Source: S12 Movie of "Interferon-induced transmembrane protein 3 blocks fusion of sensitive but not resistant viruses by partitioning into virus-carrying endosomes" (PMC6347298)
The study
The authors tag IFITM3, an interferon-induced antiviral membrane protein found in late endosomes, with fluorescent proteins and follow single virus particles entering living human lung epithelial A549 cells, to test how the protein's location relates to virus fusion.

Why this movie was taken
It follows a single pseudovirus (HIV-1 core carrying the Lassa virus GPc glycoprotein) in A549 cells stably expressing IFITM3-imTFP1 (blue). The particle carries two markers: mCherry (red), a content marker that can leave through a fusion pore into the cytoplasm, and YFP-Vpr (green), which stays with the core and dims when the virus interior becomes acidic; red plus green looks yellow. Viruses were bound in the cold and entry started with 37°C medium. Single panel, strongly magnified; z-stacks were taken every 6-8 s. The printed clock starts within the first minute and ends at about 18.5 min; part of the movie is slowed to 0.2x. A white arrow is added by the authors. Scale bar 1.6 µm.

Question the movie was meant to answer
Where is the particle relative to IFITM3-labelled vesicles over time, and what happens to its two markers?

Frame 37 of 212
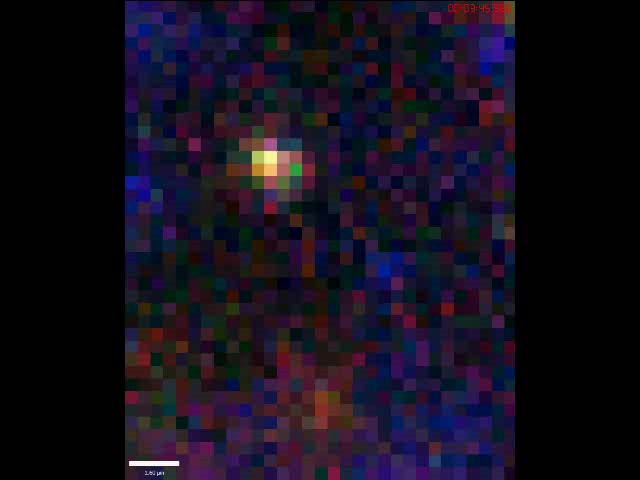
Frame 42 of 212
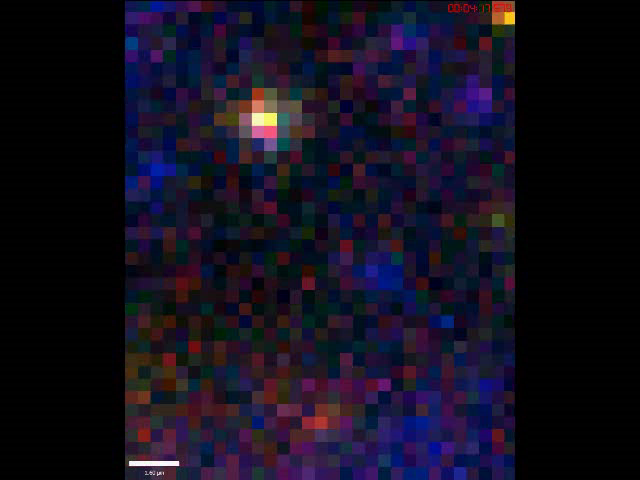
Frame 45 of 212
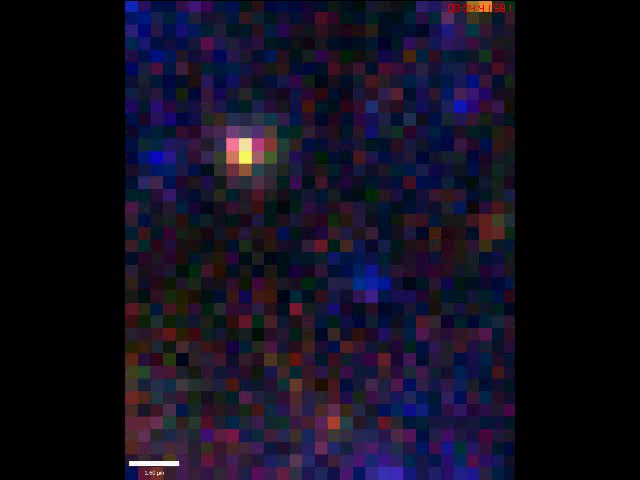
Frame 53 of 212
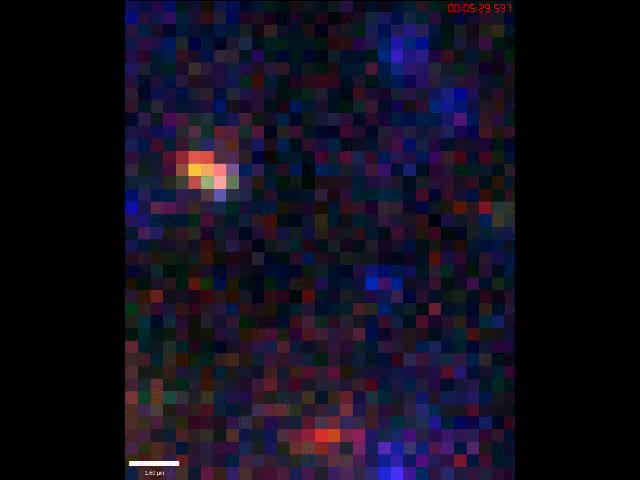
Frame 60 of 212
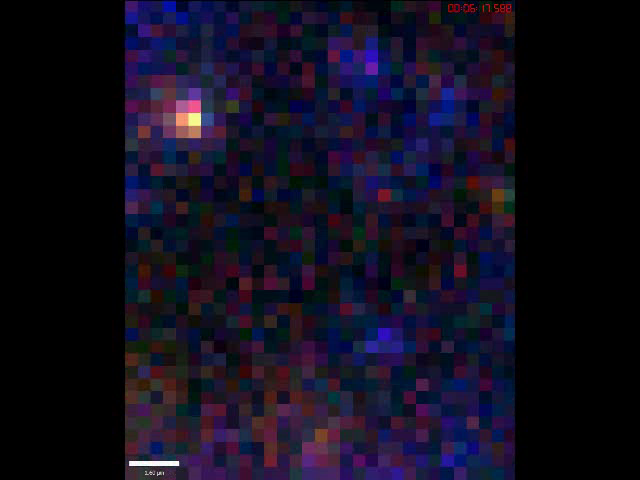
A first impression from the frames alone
The virus interior appears to acidify minutes before lasting IFITM3 association. Seen: YFP-Vpr weakens relative to mCherry from about 3-4 min, and mCherry dominates by 6 min 50 s (frame 65). Persistent imTFP1 starts only around 9 min 30 s. Established: YFP dims in acid, and the Lassa GPc-bearing viral membrane can become proton-permeable before fusion. Inference: acidification and GPc-linked leakiness begin in a carrier with little or no detectable IFITM3. If GPc is already activated when IFITM3 arrives, IFITM3 may come too late to block it, which could contribute to resistance.

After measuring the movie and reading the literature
Virus acidified with IFITM3 signal already alongside it
In this one tracked virus the interior does turn acidic from about three minutes, but blue IFITM3 signal was already at or beside it in nearly every earlier image and only brightened later, so the movie does not show acidification before IFITM3 arrives.

Untested first: this is one particle in a 2D projection. Nothing here shows which membrane carries the early blue signal, that the dimming needs acid or GPc, or that the order of events matters for restriction.

The finding joins two statements about a Lassa GPc pseudovirus: its interior acidifies from about 3-4 minutes, and IFITM3 joins only around 9.5 minutes. The first holds. The second does not.

I removed repeated frames and measured each channel at the particle. YFP relative to mCherry is flat to about 2.6 min, half-lost by about 5.4 min and near its floor by 8-9 min. YFP falls 79% and mCherry 15%. When mCherry is lost at about 14:49, YFP springs back from 329 to 1040, so the loss was largely reversible quenching. Both other Lassa movies show quenching and recovery at fusion. Acid pH is inferred.

Blue is hard to see under yellow in the merged image, but alone it is visible from frame 1. It ranks above the 95th percentile of same-frame positions in 57 of 59 frames before 9.5 min, and in 15 of 17 before dimming begins. The particle's positions from other times do not reproduce it. Two bystander spots in the same movie, one red-green and one red, show no blue, so spillover is unlikely. Near 9.5 min blue/red rises from 0.49 to 0.77; it does not begin there.

Some measurements favour the first reader. In frames 5 and 7 blue leaves the virus while red and green stay bright. Blue-red offsets are larger in the first minute, and blue is weakest at 5-6.8 min. The early signal could be a neighbour, and the paper warns that 2D overlap can be false. Order on the carrier's own membrane therefore stays open.

The paper already covers this particle. Fig 6F plots the YFP fall and an IFITM3 trace present from time 0, and the text gives colocalization 'beginning at time 0' as a reason the event is atypical. A different particle, in Fig 6A,B and S11, quenches without IFITM3. The nearest outside paper I opened, PMC10406333, proposes that GPc permeabilizes the viral membrane in early endosomes.

That IFITM3 came 'too late' is speculation from one atypical event whose premise the pixels and authors contradict. The paper favours avoidance of IFITM3 compartments and shows IFITMs inhibit Lassa GPc cell-cell fusion (Fig 8C). I class this as already in the source paper, with a misread onset.

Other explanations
1. First reader's model, quenching in an IFITM3-free carrier and then IFITM3 arrival. For: blue rises near 9.5 min; frames 5 and 7; larger early offsets; weakest blue at 5-6.8 min. Against: blue in 57 of 59 earlier frames and the authors' text. About 10% in the form 'little or no detectable IFITM3'. 'Too late to block' is untested.
2. Early blue is a separate IFITM3 vesicle or surface signal near the virus. For: as above, and the paper's S7 Movie / S3 Fig example of false 2D colocalization (text). Against: the association follows the moving virus for over 8 min, beyond the shifted-track null. About 30%.
3. Crosstalk from YFP or mCherry. Against: bystander blue/red -0.03 and -1.5/69; regression coefficients 0.08 +/- 0.14 and 0.05 +/- 0.07; frames 5 and 7. Limits: bystanders are usually dimmer than the particle, and the main one sits at the frame edge. About 3%.
4. Bleaching or focus explains YFP loss. Against: recovery at fusion. About 3%. A smaller bleaching share within the 79% fall is not excluded.
5. Channel lag explains offsets. Offset-velocity correlations are weak (0.00 and 0.29 before 9.4 min; 0.28 and 0.24 after). It may contribute to frames 5 and 7.
6. Quenching is non-specific acidification, not GPc activity. Untestable here; the paper says most non-fusing particles also quench late. This one fused.

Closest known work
PMC6347298 (opened): same particle and traces; IFITM3 colocalization from time 0, not about 9.5 min.
PMC10406333 (opened in passages): nearest outside paper. LASV GPc permeabilizes the viral membrane soon after entering mildly acidic compartments, proposed to be early endosomes, before fusion in late ones; bafilomycin blocks the exterior-acidification signal and ST-193 reduces fast YFP quenching. Same: early acidification before late compartments. Differs: no IFITM3 timing in the passages returned.
PMC9410554 (opened in passages): quenching before fusion, LAMP1 and pore dilation; no IFITM3 timing in the passages returned.
PMC3974867, PMC8915953 (not opened; listings only).
Left as new: nothing shown; only the untested idea that order on the carrier membrane matters.

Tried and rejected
Bleaching as the main cause (YFP recovers at fusion). Crosstalk (two same-movie bystanders without blue; regression). Chance overlap (shifted-track null). Channel lag as the main cause of offsets (weak correlations). Duplicate frames removed. My first check of blue after mCherry loss was circular, because tracking followed blue from frame 180, and it gave a dip to 336 at frame 177 when the tracker jumped; repeated at a fixed position blue is 1046 there. Blue/red in other movies was not used as proof: display scaling differs, S11 tracking failed late and S5 tracking was imperfect early.

